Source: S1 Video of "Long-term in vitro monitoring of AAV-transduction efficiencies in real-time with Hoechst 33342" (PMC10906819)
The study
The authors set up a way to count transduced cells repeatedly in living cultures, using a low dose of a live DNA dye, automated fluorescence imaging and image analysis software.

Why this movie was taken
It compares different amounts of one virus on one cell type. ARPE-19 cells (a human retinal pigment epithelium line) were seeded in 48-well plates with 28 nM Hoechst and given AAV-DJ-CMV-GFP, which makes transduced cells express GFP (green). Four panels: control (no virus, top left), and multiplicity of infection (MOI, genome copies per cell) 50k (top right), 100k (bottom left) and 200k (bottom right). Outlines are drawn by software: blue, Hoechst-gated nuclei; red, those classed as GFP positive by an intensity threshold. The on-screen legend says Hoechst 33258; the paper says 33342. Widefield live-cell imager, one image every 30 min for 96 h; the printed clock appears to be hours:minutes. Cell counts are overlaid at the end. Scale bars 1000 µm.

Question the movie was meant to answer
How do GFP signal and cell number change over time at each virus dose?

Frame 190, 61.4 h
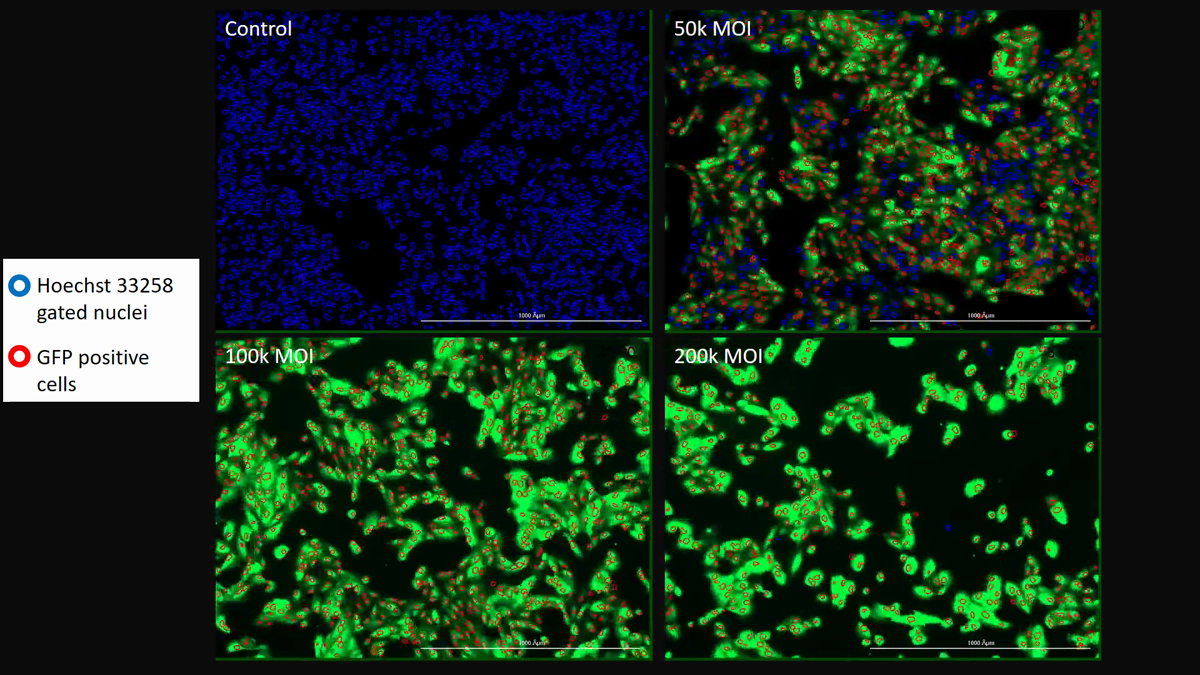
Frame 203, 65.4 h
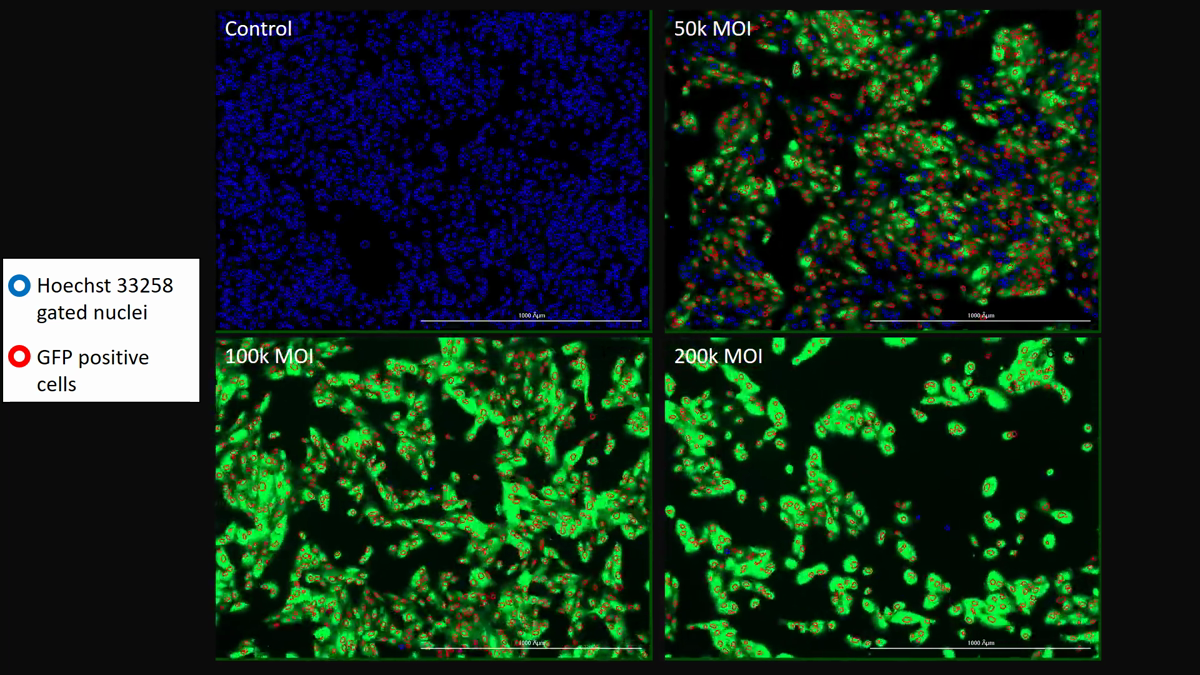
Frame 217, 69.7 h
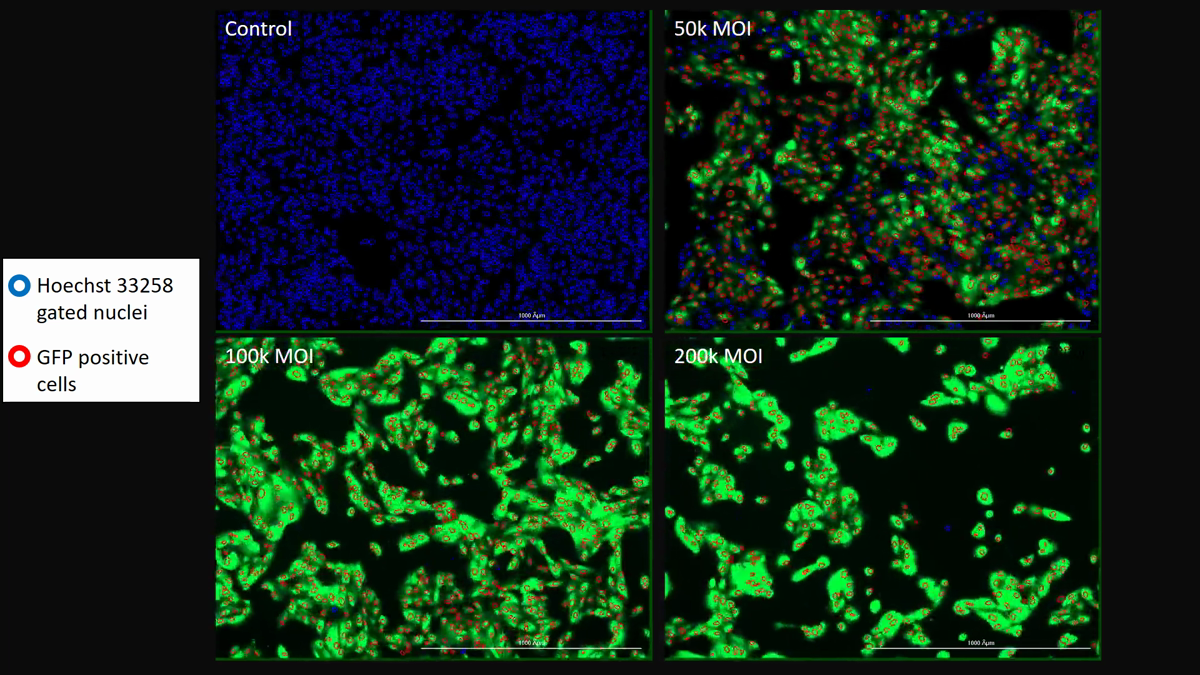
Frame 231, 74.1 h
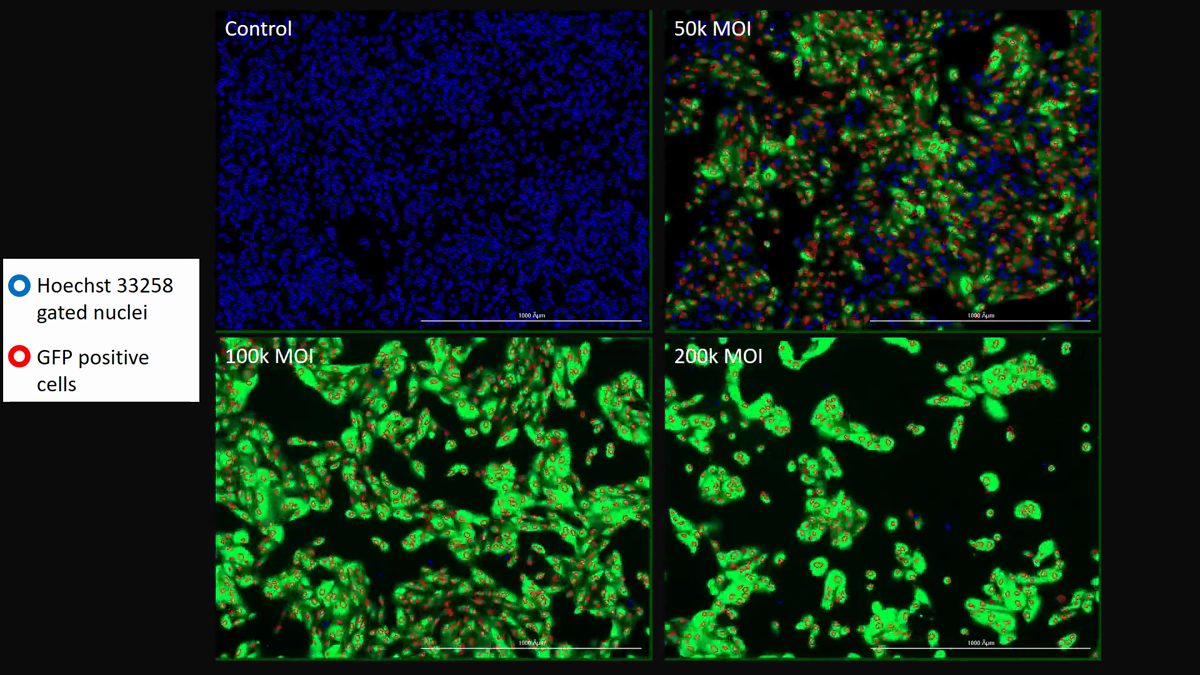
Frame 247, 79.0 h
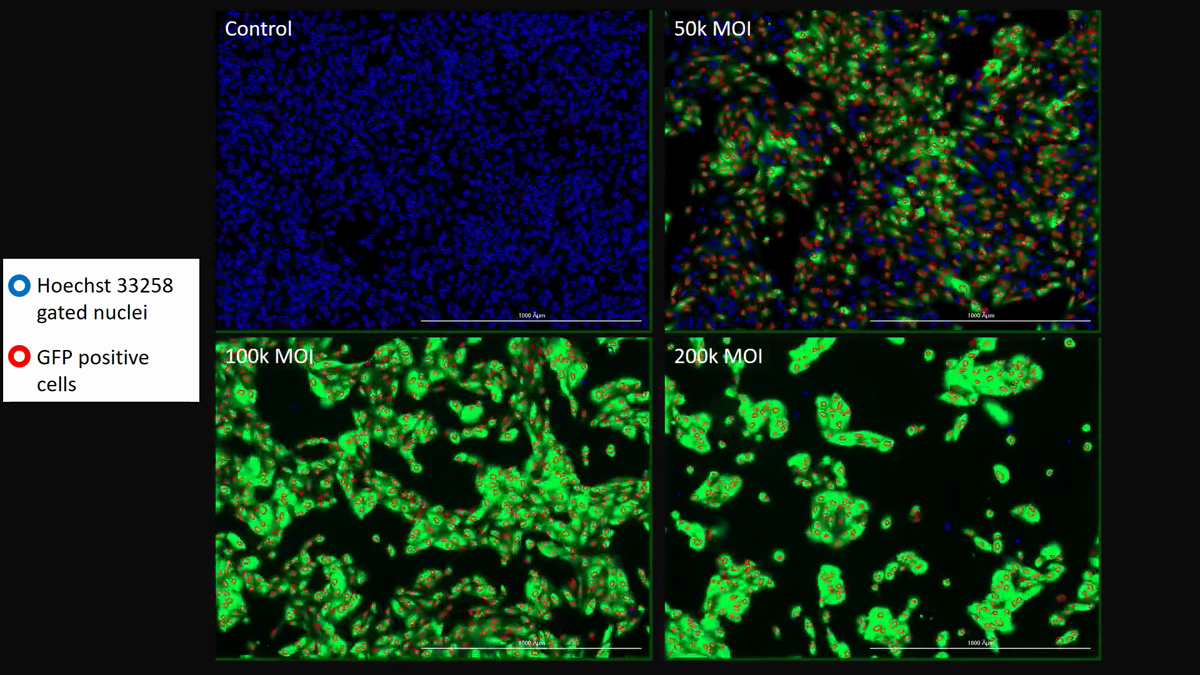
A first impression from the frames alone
Transduced and untransduced cells diverge within one well, which hints that the growth cost is cell-autonomous. Seen: from about 58 h the number of positive nuclei at 50k stays roughly constant, ending at 697, while negatives more than double to 613. Both populations share medium, dish, dye, light exposure and seeding. Inference: an effect confined to cells that received many genomes would give this, whereas a toxic virus preparation or general well damage should slow both. This internal comparison is stronger evidence than the comparison between wells. The caveat is that positives that divide, dim and fall below threshold would become negatives and give the same counts.

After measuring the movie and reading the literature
Glowing cells lose their label, mimicking slower growth
In the lowest-dose well the number of virus-marked green cells stays flat while unmarked cells about double, but tracking suggests that a sizeable part of the added unmarked cells were drawn as marked shortly before, so these counts cannot show that the virus slows only the cells it entered.

The test that would settle the question, scoring divisions of each cell against its own GFP history, cannot be run on this movie: only small, crowded outlines are shown. So I cannot say whether the growth cost is cell-autonomous. I can say that the counts do not show it.

The counts are real. With a detector within about 12% of the printed final counts in the three virus wells, the 50k well goes from about 753 positive and 266 negative nuclei at 58 h to 688 and 529 at 95.5 h. Fig 4C plots the same gap.

The inference needs the colours to be separate lineages. They are not. The cut-off is one fixed intensity, the published cloud of cells at this dose runs continuously across it, and GFP in this well falls after about 60 h while it does not at 100k. I linked nuclei between images (median step at most 2 px, spacing about 6 px) and counted net colour changes. From 58 to 95 h, 129 or 188 more went red-to-blue than back (sd 28, two settings), while negatives gained 224. The nuclei that switched had been dim.

I tested the estimator on simulated wells. With no conversion it returned 19-41; with equal growth and 169-185 true conversions it returned 98-169. So about 39-75% of the gain is probably recolouring, and implied growth is 7-19% for positives and 22-55% for negatives (inference): near-equality and a clear deficit both fit.

Several results cut against this. Conversion is firm only after 77 h; at 58-77 h it is 33 or 70 (sd 21), the lower value close to the tracker's bias, so the early divergence may be a true growth difference. Sustained switches are less lopsided, 125 against 94. Some sampled switches are link errors, and some reverse switches reflect a bright neighbour. One sign control was not significant under the strict setting, and the near-zero values at 100k and 200k are weak because few negatives exist there.

What remains is ordinary. Loss of AAV expression in dividing cells is stated in print (PMC3792901) and is the likely but untested mechanism; silencing, background drift or lost spill-over light could mimic it. The flat, all-positive 100k well fits a dose-dependent arrest, but as a comparison between wells it cannot separate a cost to transduced cells from a toxic preparation. A heritable second label, or raw images with scored divisions, would decide.

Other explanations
1) Cell-autonomous growth cost as sole cause (first reader). For: counts; at 58-77 h blue rose 36% and red 3% with weak conversion; the >97% positive 100k well stops growing near 50 h. Against: net conversion of 129-188 over 58-95 h vs 19-41 in no-conversion simulations. ~15% as sole cause. As a contributor: bias-corrected net growth is about +7 to +19% for positives and +22 to +55% for negatives (inference), which spans near-equality and a clear deficit.
2) Bystander light/threshold noise. For: several of 8 sampled blue-to-red switches coincide with a bright neighbour arriving; 1000-2000 raw flips each way. It blurs class membership; loss of haze could also create net red-to-blue. ~15% as main cause.
3) Display/background drift. For: background and class border in displayed green both fall. If raw background is not fully subtracted, falling background alone could drop borderline cells. Cannot be excluded without raw images; ~15% as main cause.
4) Bleaching: not seen at 100k, which is imaged in the same run; <5%.
5) Death or detachment of bright positives: cells with green >=100 fell 115 -> 56 and the 200k well loses positives, 366 -> 304. Not separated from dimming; may contribute and would itself be a cost to transduced cells.
6) Migration in or out of the field: not measured.

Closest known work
Nearest is the source itself, PMC10906819 (opened): same wells, Fig 4C contains both count curves; no lineage or conversion analysis. What is left as new is only the caution, for one well, that class switching feeds the gap.
PMC3792901 (opened): states that mostly episomal AAV genomes and transgene expression are lost in dividing cells; same process as inferred here, other vector and cells, no time-lapse.
PMC3219675 (opened): states that AAV infection of normal dividing cells gives G2 arrest followed by normal cycling, and p53-dependent apoptosis in hESC; relevant to a growth cost, no within-well comparison in the passages read.
PMC3087449 (opened): ARPE-19 with scAAV2 at MOI 10,000 stay healthy and expressing for 14 days; lower dose.
PMC10818700 (opened at passages): live imaging of AAV-GFP in ARPE-19; passages seen concern transduction efficiency.
PMC11641770, PMC9583144 (openings only): episomal AAV lost or diluted by division.

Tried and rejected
Wider-smoothing detectors (under-count by 15-25% or more). Sustained switches only (3, 5 or 8 images each side): overall red-to-blue excess but smaller, and about even before 77 h in some settings. Bootstrap over frames: sd 60-98, inflated because flicker cancels within a track; replaced by resampling tracks. Division scoring not attempted. Control growth after 58 h not used, because the detector saturates there. Using 100k/200k as proof of zero false flux rejected: too few negatives.

